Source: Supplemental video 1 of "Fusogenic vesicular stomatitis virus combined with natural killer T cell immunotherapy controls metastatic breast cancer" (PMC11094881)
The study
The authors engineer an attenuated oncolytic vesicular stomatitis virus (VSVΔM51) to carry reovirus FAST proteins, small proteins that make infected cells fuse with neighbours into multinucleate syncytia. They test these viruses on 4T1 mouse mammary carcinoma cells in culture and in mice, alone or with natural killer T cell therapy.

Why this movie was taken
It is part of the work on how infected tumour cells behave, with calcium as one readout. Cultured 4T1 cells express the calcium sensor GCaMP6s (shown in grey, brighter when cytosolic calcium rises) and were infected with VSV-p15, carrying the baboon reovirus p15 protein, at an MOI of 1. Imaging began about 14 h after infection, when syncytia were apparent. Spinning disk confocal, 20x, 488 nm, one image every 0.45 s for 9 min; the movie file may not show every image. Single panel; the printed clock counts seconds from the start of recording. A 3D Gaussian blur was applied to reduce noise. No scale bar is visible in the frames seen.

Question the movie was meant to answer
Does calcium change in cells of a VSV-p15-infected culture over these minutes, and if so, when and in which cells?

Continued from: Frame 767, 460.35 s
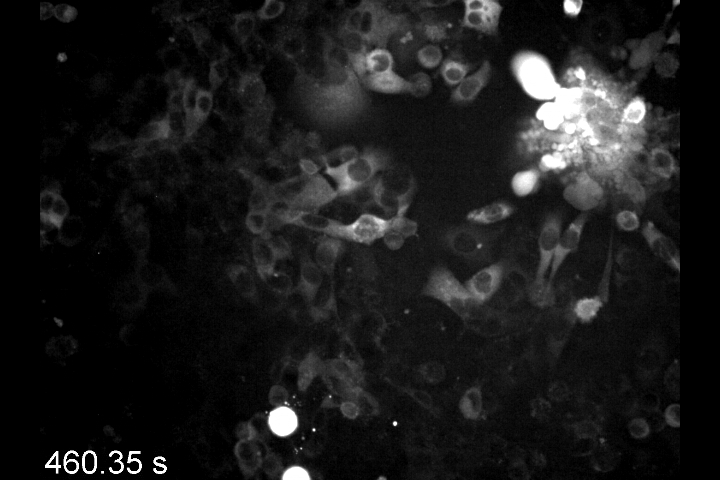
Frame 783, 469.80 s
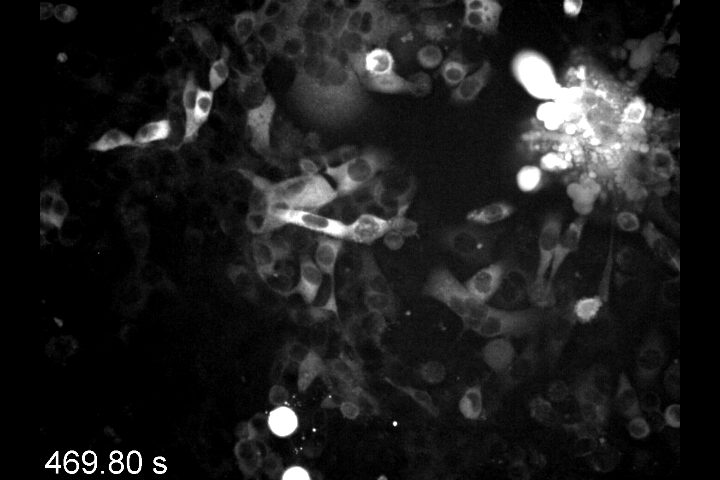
The calcium response has crossed the gap again, recruiting cells in nearly the same near-to-far order as after the first wave. The multinucleate cell brightens at its gap-facing end from 461.70 s, peaks there near 464 s, then evens out through its cytoplasm and starts to fade. The elongated chain beyond follows at about 466–470 s, a lag much like the first round's, which fits a repeated diffusing signal such as ATP. The direction within the multinucleate cell also suits a stimulus arriving from the giant syncytium's side.

The elongated cell beside the mottled one brightens at 465–469 s as the mottled cell dims, only seconds after it rather than the earlier tens of seconds. Such a variable lag weakens a fixed cell-to-cell relay, though touching cells may still assist.

On the giant syncytium, the pear-shaped bleb saturates, so it is probably still connected. The smooth lower-tip bleb breaks into several lobes while only moderately bright, consistent with pressure finding new weak spots in the cortex.

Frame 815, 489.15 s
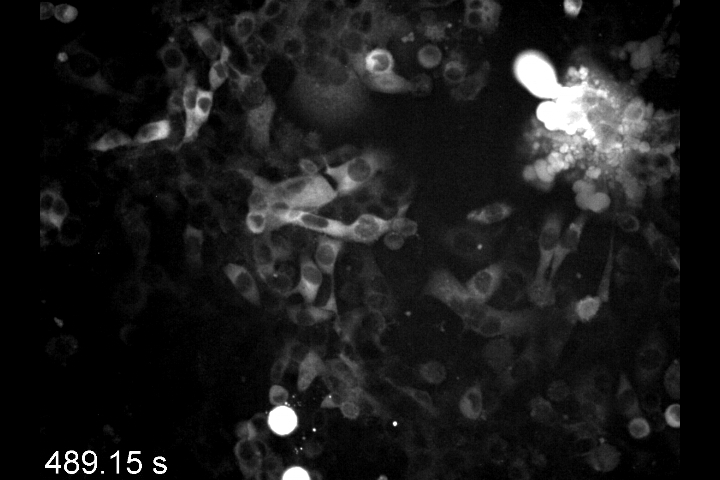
The giant syncytium is clearing its second calcium rise much sooner than its first. GCaMP6s signal in the lower and middle body and the flank crests at about 472 s and falls clearly from about 480 s, some 25 s after the wave passed, whereas the first rise took about 45–50 s to begin falling. ER stores were probably only partly refilled, so less calcium was released. The upper lobe and elongated balloon remain saturated, again marking that region as the likely source.

The pear-shaped bleb, now round, dims steadily and shrinks while lobes appear beside it, and by about 483 s it is one of a dim cluster. It fades along with its parent cytoplasm, as a connected bleb would, though its own pumps could do the same. The lower-tip lobes keep reshaping while dim.

Across the gap, the elongated chain fades while cells beyond it brighten by 489 s. A cell below the multinucleate one rises from about 476 s, and the small cell at the elongated cell's far end from about 477 s, late as before. The outward spread thus outlasts the syncytium's peak, fitting diffusing ATP, perhaps with relay.

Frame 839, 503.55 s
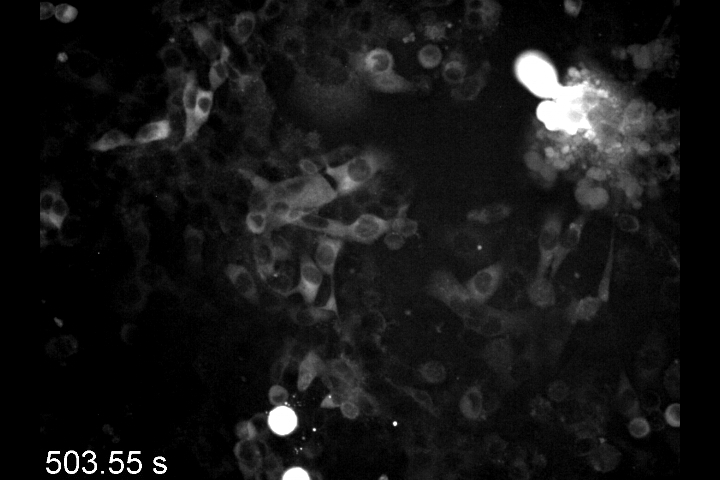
The giant syncytium keeps clearing its second calcium rise, and no third wave starts. GCaMP6s signal falls steadily through the middle body, flank and free-edge blebs, and more of the tissue around the upper nuclei drops out of saturation. The balloon and the lobe at its base stay saturated, so the steep internal step seen after the first wave has returned. Persistent entry there, perhaps through leaky membrane, against working pumps elsewhere would explain it, though saturation could hide a slow decline.

The free-edge cluster rounds into smoother blebs as it dims, and the lower-tip lobes stay inflated, so clearance again runs ahead of any bleb retraction.

Outside, recovery also follows roughly the order of activation. The oval and round cells near the lower tip fade, as do the diffuse dome and the elongated cell across the gap, while late responders below the multinucleate cell and in the far chain remain brighter. Recruitment is tailing off but has not quite ended: two cells near the saturated, probably dead bodies brighten from about 489 s and peak near 500 s, and they showed little or no response to the first wave. This far, late edge fits a spreading and weakening trigger such as ATP.

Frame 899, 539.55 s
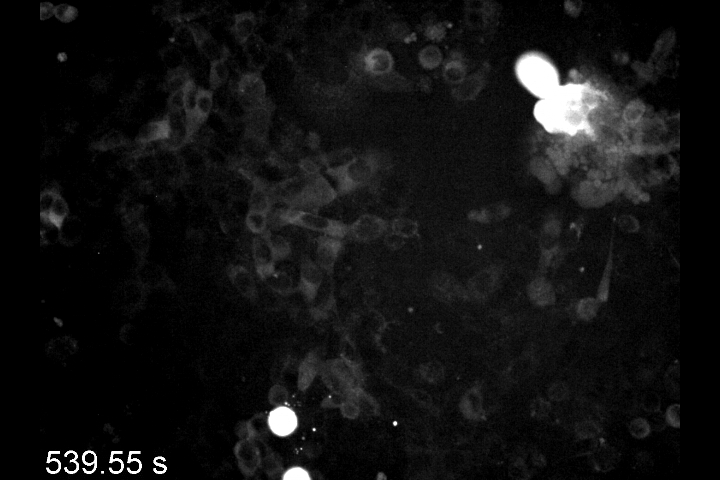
The culture is returning toward rest after the second wave, apart from the source region of the giant syncytium. GCaMP6s signal falls through its lower and middle body, and bright cytoplasm retreats to a sharply bounded patch around the upper nuclei. The balloon and lobe stay saturated to the end, so sustained entry or very slow clearance there is likely, though saturation hides any partial decline.

Many small blebs capping the lobe and flank dim and disappear or flatten, while the free-edge blebs gather into broader, smoother lobes. Cortex is probably reassembling under the small ones, but large ones persist, so falling calcium does not reverse the damage uniformly.

Across the gap, the multinucleate cell and its neighbours fade steadily. A cell in the far chain drops mainly between 509 and 516 s, and its elongated neighbour fades last. Bleaching may add to this slow dimming. Most responders therefore regain control of calcium, and over the whole recording rises began locally at the syncytium's margin, then spread twice through its body and recruited separate cells.

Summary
VSV-p15 makes infected 4T1 cells fuse, and here one giant syncytium pools dozens of nuclei in a shared cytoplasm. It starts quiet, then withdraws its thin margin from about 34 s, probably as adhesions yield to actomyosin tension. GCaMP6s reports brief, local calcium rises at its edge (57–68, 84–98, 138–167, 185 and 210–221 s), followed by longer ones. By 206 s the margin blebs, and at 240–251 s the syncytium pulls off its neighbours and contracts. At about 291 s a large rise starts in the upper lobe and spreads through the body as a wave, probably sustained by ER release or calcium influx. Separate cells respond progressively farther away until about 350 s. The body clears calcium from about 350 s, its middle, flank and lower parts together, while the lobe lags: its signal dips only partly, lowest near 400 s, and climbs again from about 424 s. A second wave leaves it at about 447–460 s, recruits many of the same cells and clears sooner. By 539.55 s most cells are near rest, but the lobe and its balloon-like bleb are saturated.

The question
Yes: calcium changes, in both the giant syncytium and separate cells. The movie answers when and where clearly, but the cause only partly. Small transients occur from about 40 s, the first in a single-nucleus cell. The main rise is confined to the upper lobe at 294.30 s and peaks through the body at about 335–345 s; the second is leaving the lobe at 453.15 s. Single-nucleus cells and a smaller multinucleate cell across the gap also respond, while many other cells show no clear change. GCaMP6s gives relative calcium, and thickening during contraction may add brightness, but reversible signals in cells that keep their shape support real changes. With one syncytium, no uninfected or non-fusing virus control, and unknown infection status of neighbours, the movie cannot attribute the signals to p15 or fusion.

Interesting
1. Separate cells respond later the farther they lie from the lobe, in both waves (rank correlation about 0.8 over more than 100 sites), and in a similar order each time; some respond before the wave reaches the adjacent syncytial margin. This suggests a diffusing signal, perhaps with relay. Rotavirus-infected cells release ADP that drives calcium waves through P2Y1 receptors on neighbours [PMC10790754], so ADP is as plausible as ATP. I am fairly confident of an extracellular component, but not of its identity. Test with apyrase, P2Y1 and other P2 blockers, gap-junction blockers and an ATP/ADP sensor.

2. Retraction and blebbing precede the first wave, and blebs swell or reshape while calcium is only moderate or falling. Contraction and pressure may therefore drive them, and membrane stress might trigger the calcium. Yet the early flashes at 84–98 and 138–150 s were each followed by faster withdrawal of the corner that flashed, and in other blebbing cancer cells calcium promotes bleb expansion [PMC7817837], so influence may run both ways. The order is clear; the causation is a guess. Test with blebbistatin, a calcium chelator and a myosin reporter.

3. The upper lobe launches both waves and never empties, while the rest of the body recovers twice. Its signal does dip before the second climb, so pumping there is weak or outmatched rather than absent. A local membrane leak or failing pumps could make it a pacemaker. I am moderately confident that it is the source, but not of the mechanism. Test with a membrane-impermeant dye, calcium-free medium, thapsigargin and a lower-affinity calcium sensor.

